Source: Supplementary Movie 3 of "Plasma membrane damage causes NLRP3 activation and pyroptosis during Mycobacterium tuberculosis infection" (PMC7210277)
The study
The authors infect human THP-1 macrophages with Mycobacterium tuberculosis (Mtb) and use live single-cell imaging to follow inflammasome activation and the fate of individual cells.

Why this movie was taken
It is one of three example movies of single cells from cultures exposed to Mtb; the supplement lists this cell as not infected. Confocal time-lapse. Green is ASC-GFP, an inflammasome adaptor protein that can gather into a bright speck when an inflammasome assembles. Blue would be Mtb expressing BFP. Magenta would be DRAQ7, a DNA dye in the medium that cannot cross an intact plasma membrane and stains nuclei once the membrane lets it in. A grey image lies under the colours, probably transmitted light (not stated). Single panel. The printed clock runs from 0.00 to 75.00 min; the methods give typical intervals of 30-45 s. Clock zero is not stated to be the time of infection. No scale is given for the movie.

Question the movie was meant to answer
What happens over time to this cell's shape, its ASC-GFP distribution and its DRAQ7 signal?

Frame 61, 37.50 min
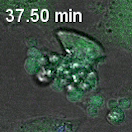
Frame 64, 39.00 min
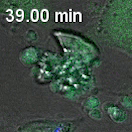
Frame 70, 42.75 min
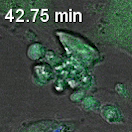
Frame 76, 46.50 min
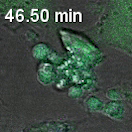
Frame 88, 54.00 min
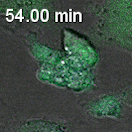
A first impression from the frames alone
Separate-looking compartments lose their spherical shape within the same few minutes. Seen: at 45-46.50 min the flank sphere, granule-rich lobe and three outlying bodies are round and distinct. By 48.75-52.50 min clefts fill, dark halos fade, the outlying bodies form one irregular mass and the flank sphere becomes tapered. The wedge keeps its edge. Known: apoptotic bodies usually stay round or swell. Inference: bodies that look separate change together, so they may share cytosol through tethers, lose cortical tension together as ATP falls, or re-adhere as in early recovery from blebbing. A small focus shift is the main rival.

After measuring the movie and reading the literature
Blebs of a dying macrophage smooth and merge
In one filmed dying macrophage, about twenty minutes after it broke into round blebs, three bleb regions lost their round outlines within about three minutes of each other and a nearby group of fragments merged into one piece, with no sign of the death dye entering.

The cell in Supplementary Movie 3 is a spindle-shaped macrophage that bursts into blebs at 23-24 min on the printed clock, then becomes a knot of spheres, a wedge-shaped lobe and a string of outlying bodies. The first reader noticed that around 45-54 min everything except the wedge lost its roundness together.

What cannot be tested comes first. This is one cell, in one plane, and the only apoptosis movie. No height, actin, membrane or ATP signal exists, so the cause is open. A spreading test on the outlying mass went against that idea: its area falls from 622 to about 520 pixels.

The change itself is in the pixels. In 3 of 3 bleb regions on the main body, dark halos fall: flank 111 to 2 pixels, lobe 98 to 5, cluster 169 to 55, while contrast in the clear neighbour and background is steady. Half-times of 45.75, 48.0 and 48.75 min make this staggered. In green, the valley between the two larger outlying bodies fills from about 0.5 to 0.86 and then disappears between 47.25 and 49.5 min, and the pictures show them approaching and joining. They were already drawn out, with thin links, by 42.75 min. At 66-73 min the merged piece moves against the main body.

Several measurements limit this. Halos partly return in cluster and lobe; the wedge and the infected neighbour dip slightly; sub-peaks reappear in the merged mass at 54-55.5 min; main-body solidity rises only from about 0.75 to 0.80-0.85 in clean frames; total green falls about 15% late. No DRAQ7-like signal appears in nine sampled frames, whereas the same measure finds it in Movies 1 and 2. One necrotic cell, in Movie 2, keeps round blebs for hours by eye, but it later lyses and is an imperfect contrast.

The likeliest account is subsiding blebbing force in an unlysed cell, with blebs drawn in or settling and outlying bodies merging along tethers. Passive loss of tension and bodies sinking into focus are close rivals. Recovery is unlikely: the cell re-rounds.

The paper uses this cell as its example of apoptosis. Fig. 1f prints the end state but skips and does not describe the smoothing, and by eye its labels run almost twice as long as the movie clock. The nearest opened paper reports apoptotic bodies fusing back to a HeLa cell after washout; beaded protrusions are known in apoptotic monocytes. What remains is one macrophage in which fragments merge without rescue: a modest lead, worth counting in other cells.

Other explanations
(a) Bodies sinking or a small focus change: about 20% as the main cause. For: halo contrast depends on height; halos return later; wedge and infected neighbour contrast dip slightly. Against: neighbour and background unchanged, wedge keeps most of its dark edge, and bodies visibly join in green.
(b) Passive loss of cortical tension (ATP fall, cytoskeleton cleavage) in a committed dying cell: about 25%. For: changes within about 3 min; late loss of green; Fig. 1f +90 panel is still a shrunken, knobbly cell. Against: halos return and the fragment moves late, though elastic recoil could do this.
(c) True recovery (anastasis): about 4%. For: smoothing, merging, no DRAQ7. Against: no return to the spindle shape, late re-rounding, falling green.
(d) Push or pull by a neighbour's edge: about 6%, for the outlying bodies only; faint green lamella lies beside them. Untested.
(e) Repeated or spliced frames: excluded as the cause.

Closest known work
NEAREST, PMC6170572 (passages opened): anastasis review; Fig. 1e legend reports two apoptotic bodies fusing to the cell body in a HeLa cell recovering after staurosporine washout. Same: separate-looking bodies rejoin. Differs: washout and recovery there; here neither. LEFT AS NEW: only one macrophage in which outlying bodies merge with each other, without washout or recovery.
PMC10329692 (passages opened): blebbing reversed in neuronal cells after ethanol removal; differs in cell type and washout.
PMC4490561 (passages opened): apoptotic monocytes form beads-on-a-string that shear into bodies; same lineage and beaded shape; passages read describe separation, not merging.
PMC6414319 (passages opened): times apoptotic bleb retraction in stem cells; no fragment merging in the passages read.
PMC4632591 (not opened, abstract): bleb retraction model.
PMC12817897 (not opened, abstract): beaded apoptopodia in influenza-infected macrophages.

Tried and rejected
Strict simultaneity: rejected, half-times span about 3 min. Spreading of the outlying mass: measured area falls, so rejected as a shown result. Component count as proof of merging: rejected, depends on threshold and includes part of the main body; the valley and the pictures are used instead. Whole-field refocus: not supported by neighbour and background, but height changes of single bodies remain possible. Lysis: no DRAQ7-like signal in nine sampled frames; however green falls by about 15% late, so slow leakage, thinning or out-of-plane movement is not excluded. Full recovery: not reached by 75 min. Shared cytosol: not inferable.

